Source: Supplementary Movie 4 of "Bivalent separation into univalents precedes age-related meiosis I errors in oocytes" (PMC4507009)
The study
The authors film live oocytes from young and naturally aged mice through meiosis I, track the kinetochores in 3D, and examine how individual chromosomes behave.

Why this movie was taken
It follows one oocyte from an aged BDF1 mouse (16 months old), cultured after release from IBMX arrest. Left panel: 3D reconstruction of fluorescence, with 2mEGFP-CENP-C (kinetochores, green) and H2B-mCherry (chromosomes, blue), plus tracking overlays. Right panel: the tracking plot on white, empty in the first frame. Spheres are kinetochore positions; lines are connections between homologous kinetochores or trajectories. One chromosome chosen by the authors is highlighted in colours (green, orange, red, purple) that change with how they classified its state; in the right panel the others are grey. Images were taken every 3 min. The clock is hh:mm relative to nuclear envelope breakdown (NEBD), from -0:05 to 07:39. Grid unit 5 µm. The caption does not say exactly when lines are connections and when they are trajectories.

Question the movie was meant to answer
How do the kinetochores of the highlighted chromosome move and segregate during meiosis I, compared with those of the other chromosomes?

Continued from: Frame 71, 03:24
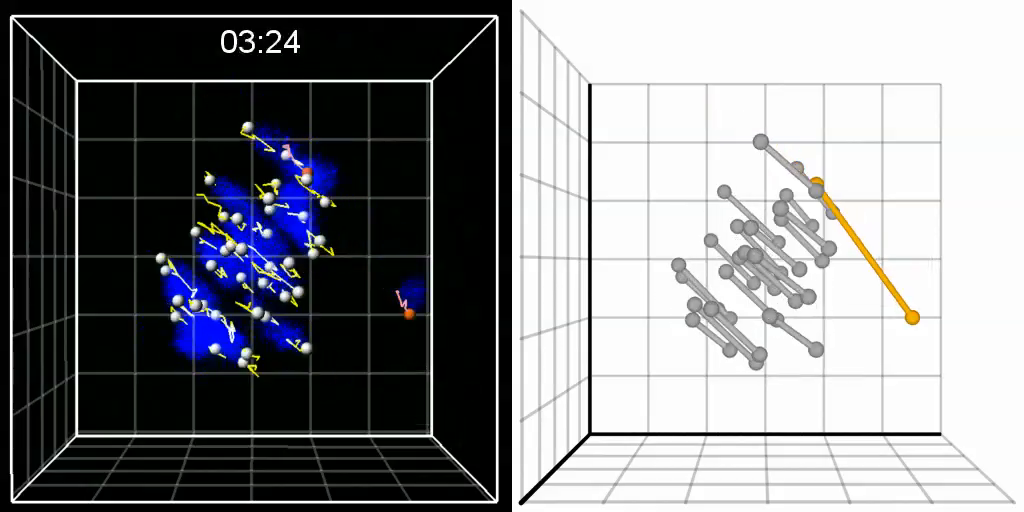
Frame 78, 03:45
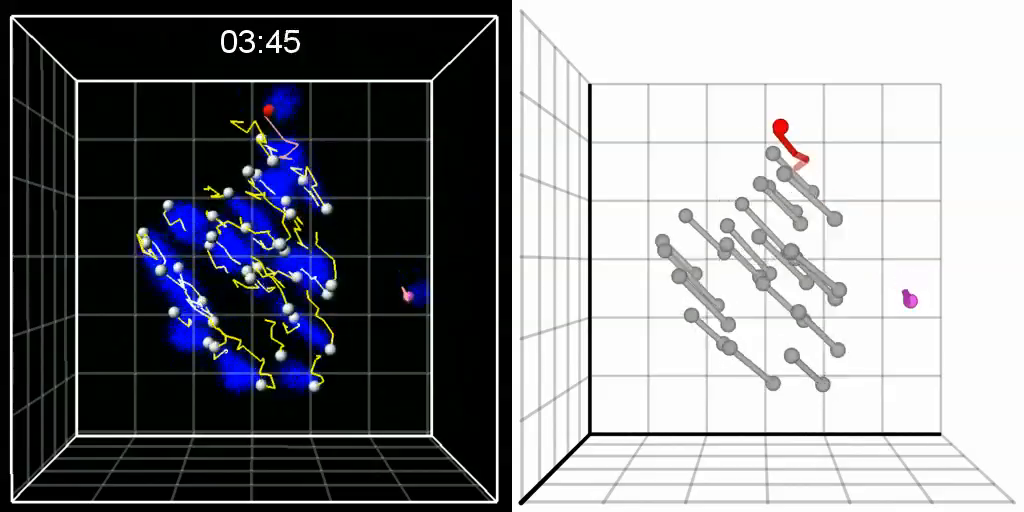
The last connection between the two highlighted homologues has probably just failed, leaving two univalents. The homologue at the end of the band shifts 2-3 µm by 03:30 and partly returns. Between 03:39 and 03:42 it runs another 2-3 µm out of the band, with its own H2B mass, while its partner moves about 1 µm the other way. Their separation jumps from about 15 to over 18 µm in that one step, and by 03:45 the authors drop the link and classify the two individually, as they draw known univalents elsewhere in the study.

Since 01:54 the two had stayed about 15 µm apart (12-17 µm) and followed each other, so a chromatin thread below detection probably coupled them until now. Independent attachments to opposite poles could have kept a similar spacing, so the moment of rupture is inferred from motion, not seen.

The other bivalents remain paired and stretched in parallel, though the band loosens into more distinct chromatin bodies. The failure is therefore still local, not anaphase.

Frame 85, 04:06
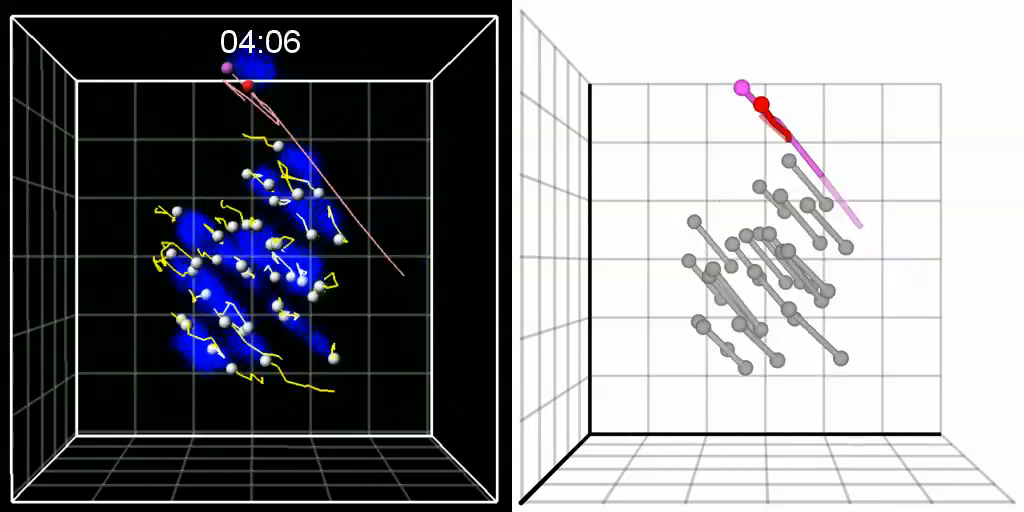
The two separated homologues now share one side of the spindle: the univalent that had been poleward on the far side has crossed to its partner. It starts slowly, 1-2 µm per step, then accelerates after 03:51 and covers about 11-12 µm between 03:54 and 04:00, with its H2B mass, along the shared axis past the edge of the band. The opposite-side positions I noted at 03:45 were therefore temporary. Probably its old attachments released and it was recaptured by microtubules from the other pole, or carried along the spindle by a motor. Recoil of an unseen tether is possible too, but would not explain its passing its partner.

The partner moves out about 4 µm by 03:51 and returns by 04:00, before both move outward about 3 µm. If both now face the same pole, anaphase would send both homologues to one daughter.

Intact bivalents keep their homologues linked and parallel, and one at the band's edge shifts about 5 µm inward, so anaphase has not begun.

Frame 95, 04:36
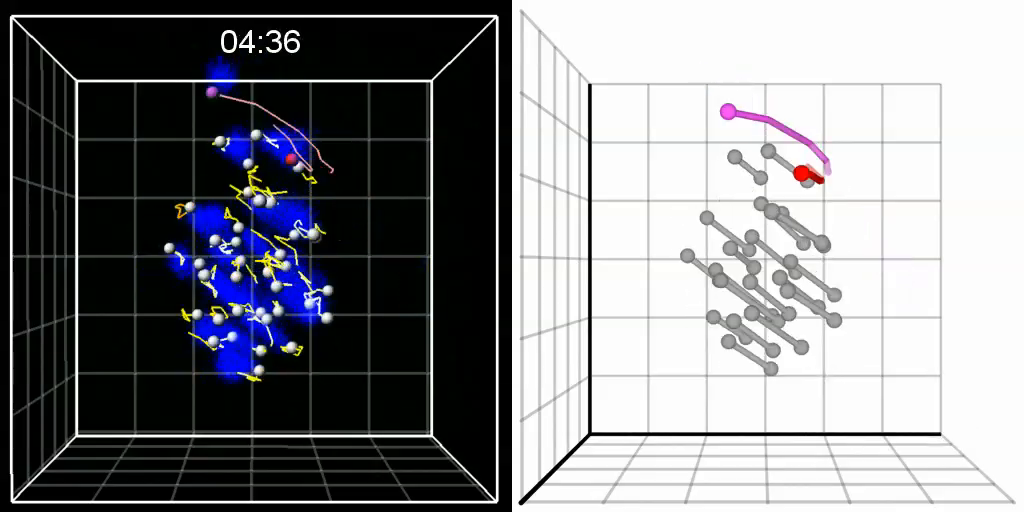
The two univalents abandon their shared poleward position and again move independently, so the same-pole placement at 04:06 was temporary. The more mobile one first goes about 3 µm farther out, then reverses at 04:09 and runs about 12 µm in two 3-minute steps, passing its partner and continuing beyond the bivalents at the band's end by 04:21. It then returns, slowly at first, covering about 7 µm from 04:30 to 04:36. Its arms mostly point outward while its kinetochore faces the chromosome array, suggesting travel over the spindle surface, probably by repeated loss and capture of microtubules from either pole.

Its partner moves steadily inward by about 8 µm until 04:27, then stays beside a bivalent at the band's end. Their differing paths weaken the idea of a tether but do not show sister biorientation.

The intact bivalents remain linked and parallel, and one at the band's far edge moves about 4 µm inward. Joined homologues still hold position; anaphase has not begun.

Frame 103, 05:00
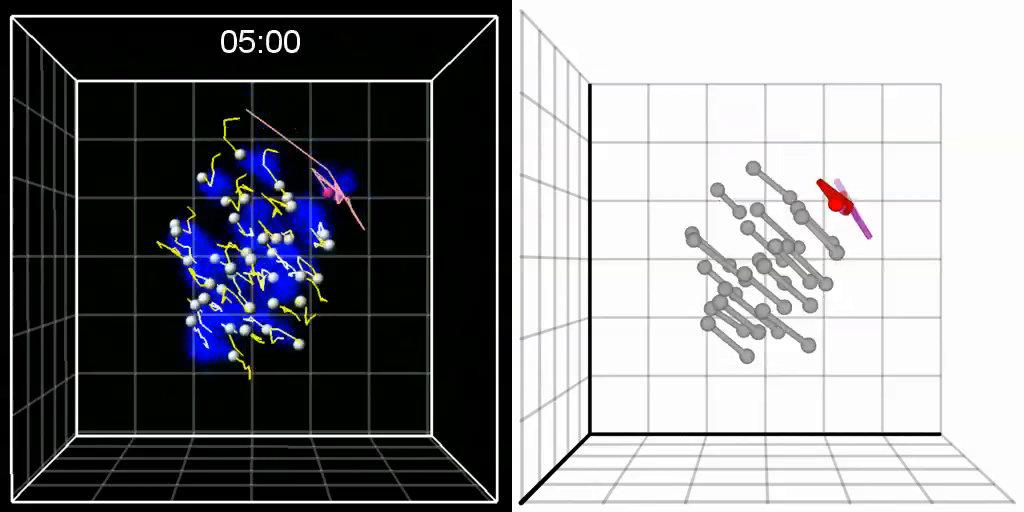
The more mobile univalent again crosses to the other side of the spindle, then turns back, so neither separated homologue has a lasting attachment to one pole. It barely moves until 04:39, then accelerates along the shared axis, travelling about 15 µm by 04:51, with the last two 3-minute steps over 5 µm each. It carries its own H2B mass past its partner, then falls back about 3 µm by 04:57. The partner, earlier beside the band's end, moves out about 5 µm by 04:45, then wavers by 1-4 µm.

By 05:00 the two kinetochores overlap in this view, just beyond the band's edge. This is probably a crossing of paths in a shared microtubule region; nothing shows that the homologues have rejoined. Repeated release and recapture, or motor transport, still explains the reversals best.

The intact bivalents stay linked and parallel, and the outermost moves about 3 µm inward after 04:51. The band shortens from about 19 to 16 µm, so joined homologues are still congressing and anaphase has not begun.

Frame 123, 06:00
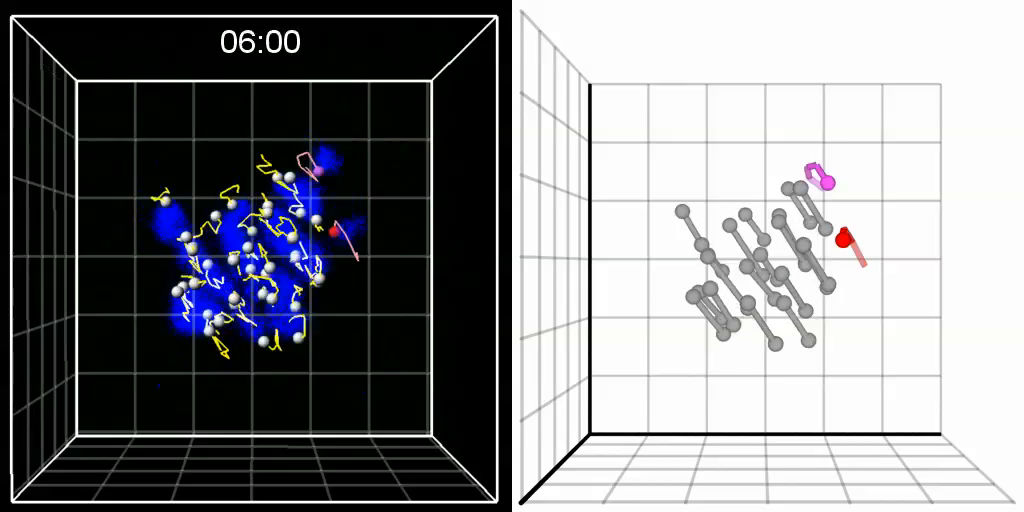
The two separated homologues still find no stable attachment, and they now explore the same stretch of the spindle one after the other. The previously steadier univalent runs about 6 µm along the shared axis by 05:09, and the other follows by 05:21, bringing their kinetochores close together again. They soon diverge: the first runs back about 10 µm by 05:39, overshoots slightly and then returns 2-3 µm, while the second drifts back about 3 µm and wavers. The near-identical paths suggest a shared microtubule route.

By 06:00 both flank the band's end, about 5 µm apart roughly along the axis. They sit rather like a bioriented bivalent, but with separate H2B masses, so nothing indicates rejoining, and neither position has yet proved lasting.

The intact bivalents remain linked, with no anaphase. Their common axis turns by roughly 15-20° in this view, probably as the spindle rotates, which explains only a small part of the univalents' travel. One bivalent on the far flank edges about 2 µm toward one pole, still paired.

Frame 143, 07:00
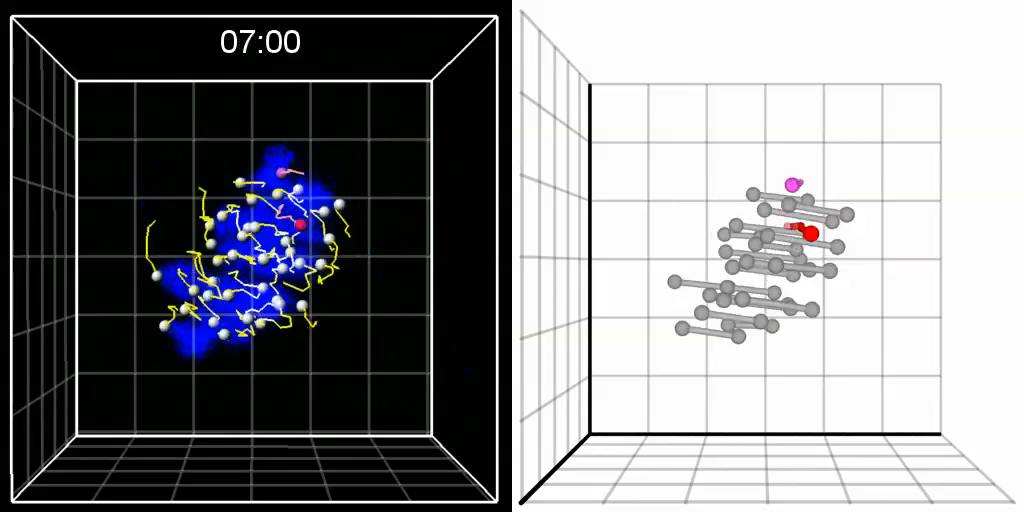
The oocyte's two separated homologues reach the middle of the spindle, probably by congressing, while the spindle itself appears to turn. By 06:09 one univalent runs about 5-6 µm along the shared axis toward the other, which moves about 3 µm the same way. They pass each other by 06:21, then both run back 4-5 µm by 06:30, again suggesting a shared microtubule route.

From 06:30 the bivalents' common axis swings by about 40° in this view and peripheral kinetochores sweep around together, as whole-spindle rotation would produce. This probably explains much of one univalent's later 4-5 µm shift. By 07:00 it sits at the band's end and its partner lies within the band, both moving little since 06:51.

They now lie side by side across the axis rather than facing opposite poles. Their sister kinetochores may be attaching to opposite poles, which would favour sister separation at anaphase, but each still has one tracked position, so this is unproven. The intact bivalents remain linked and stretched, though staggered; anaphase has not begun.

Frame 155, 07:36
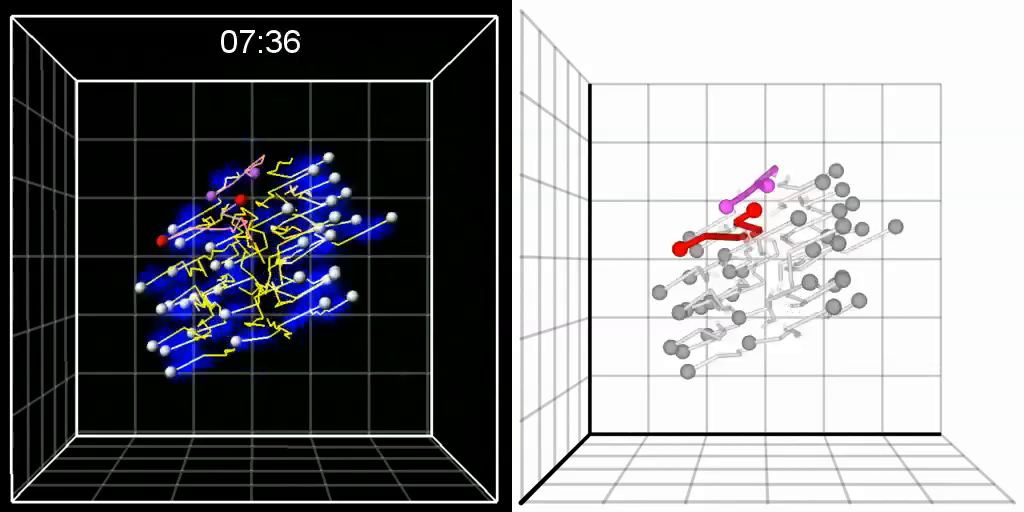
The oocyte has entered anaphase I, and both univalents split into sister chromatids instead of travelling whole to one pole. First the intact bivalents gather into a tighter plate, narrowing along the spindle axis from about 15 to 10 µm as that axis keeps turning. The univalents are still unsettled: by 07:09 they stand on opposite faces of the plate, nearly 10 µm apart, before one crosses by about 6 µm between 07:12 and 07:24.

Anaphase starts between 07:30 and 07:33, when the authors drop every homologue link and the kinetochore array widens from about 11 to 14 µm, as expected if separase cleaves arm cohesin. By 07:36 homologues are roughly 12-15 µm apart, in two chromatin groups. The univalent that crossed shows two tracked kinetochores about 2 µm apart at 07:30 and nearly 8 µm apart at 07:36. One reaches a segregating group; its sister follows it by about 2 µm until 07:33, then reverses and lags near the midzone, suggesting competing pulls. The other univalent's sisters part by about 4 µm along the axis, both still trailing.

This supports sister biorientation around anaphase onset. In human oocytes most univalents lie mid-spindle with sisters facing opposite poles (PMC4755749). Centromeric cohesion must have opened, but age need not be why: in another movie of this study, a univalent in a young Sycp3-null oocyte also splits at anaphase. The laggards' final poles remain undecided.

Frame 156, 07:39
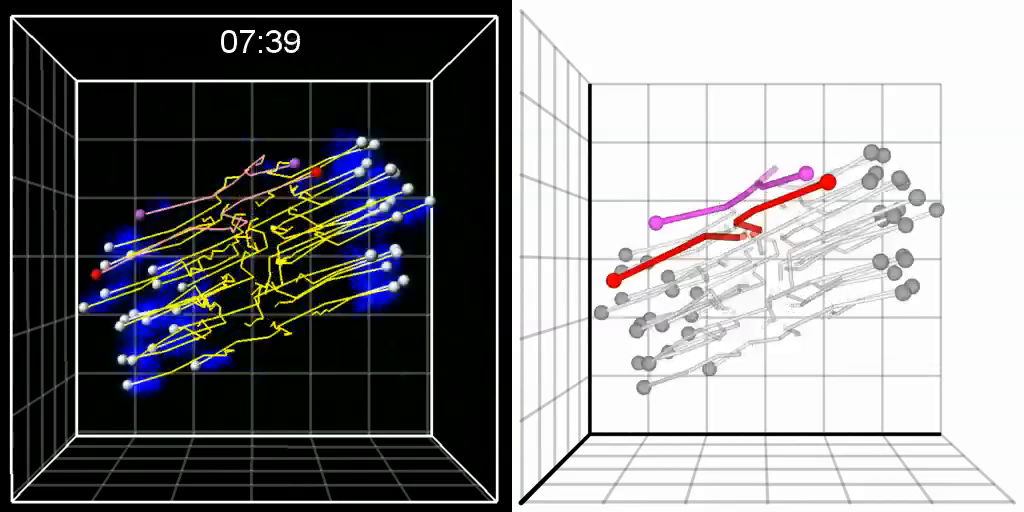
The oocyte completes the main poleward separation of anaphase I, and each univalent's sisters go to opposite sides. In 3 minutes the two homologue groups part by roughly 10 µm, to about 24 µm, leaving a midzone almost clear of H2B. Kinetochores lead along nearly parallel paths while chromatin arms trail, as expected for microtubule pulling plus spindle elongation.

One univalent's sisters go from about 8 to 21 µm apart, and the other's from about 4 to 14 µm. This settles the direction I left open at 07:36: each side receives one chromatid from each homologue. Three sisters still trail, the two on one side by at least 3 µm, and no polar body has formed, so final inheritance is probable but unseen.

The daughters would have balanced chromatid numbers, but these chromatids lack joined sisters. In meiosis II they would probably segregate at random, risking aneuploidy. Joined homologues separated normally, so early loss of their link, probably through weakened cohesion, best explains this chromosome's unstable movements and sister splitting.

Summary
In meiosis I, crossovers and arm cohesion join homologues, so opposing pulls create tension that stabilises their attachments. After NEBD the oocyte condensed and individualised its bivalents (mostly by 00:33) and spread them outward. By 01:21 many stretched along a shared axis, probably as the spindle became bipolar.

The highlighted bivalent stretched, collapsed at about 01:33, then overstretched to over 14 µm by 01:54. Its two H2B masses then looked separate, but the kinetochores stayed about 15 µm apart and followed each other along the spindle, so a thin connection probably lasted until about 03:42. After that the two univalents moved independently for hours, probably because attachments to either pole were repeatedly lost and remade. Meanwhile the intact bivalents stayed linked and formed a band.

The univalents reached the band by about 07:00 but kept shifting until about 07:24. Anaphase began between 07:30 and 07:33. Intact bivalents separated their homologues, whereas both univalents split their sisters. By 07:39 each side held one chromatid from each highlighted homologue. Weakened cohesion is the likely cause of the early failure, but it was not measured.

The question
The highlighted chromosome's kinetochores first moved as a linked pair, then overstretched (01:45-01:54; far apart at 02:06) and shifted together at 12-17 µm spacing, always in the same order. From 03:45 they travelled independently, with excursions of up to about 15 µm, crossing sides and passing each other (03:54-04:51; 04:36 shows one such track), while other pairs stayed linked and shifted less. At anaphase their sisters went to opposite sides (07:33-07:39), whereas the other bivalents parted as homologues.

The movie answers the question clearly for movement and segregation in this one chromosome and oocyte. It answers only partly for mechanism: microtubules and cohesin are unlabelled, the exact time of physical separation is uncertain, and final inheritance is unseen. Without a young oocyte here, the movie alone cannot show an effect of age.

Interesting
1. The bivalent gave way in two steps: overstretching before any plate had formed, then probable rupture almost two hours later. Early, unbalanced pulling might start the failure of weak links; in another aged oocyte of this study, however, the corresponding change of class comes only at about 04:26. Confidence: moderate for the two steps, low for the cause. Test: image microtubules, Rec8 and fine chromatin threads, cut any thread by laser, and reduce early pulling or reinforce arm cohesion.

2. Anaphase followed within about 10 minutes of one univalent's last run across the plate (07:12-07:24). Sister biorientation may have satisfied the spindle checkpoint; alternatively, the checkpoint tolerates a few unstable kinetochores, as rare achiasmatic chromosomes do not block the first division (PMC3898714). Confidence: low, from one cell. Test: film Mad2 and securin alongside resolved sister kinetochores, and compare oocytes whose univalents remain poleward.

3. At 07:39 three univalent sisters still trail, and so does one kinetochore of another chromosome, by about 5 µm, with its own H2B mass. Late or merotelic attachment could slow them, but 3 minutes may be too short to distinguish delay from true lagging. Confidence: high for the lag, low for the mechanism. Test: follow polar body extrusion and examine cold-stable microtubules at these kinetochores.

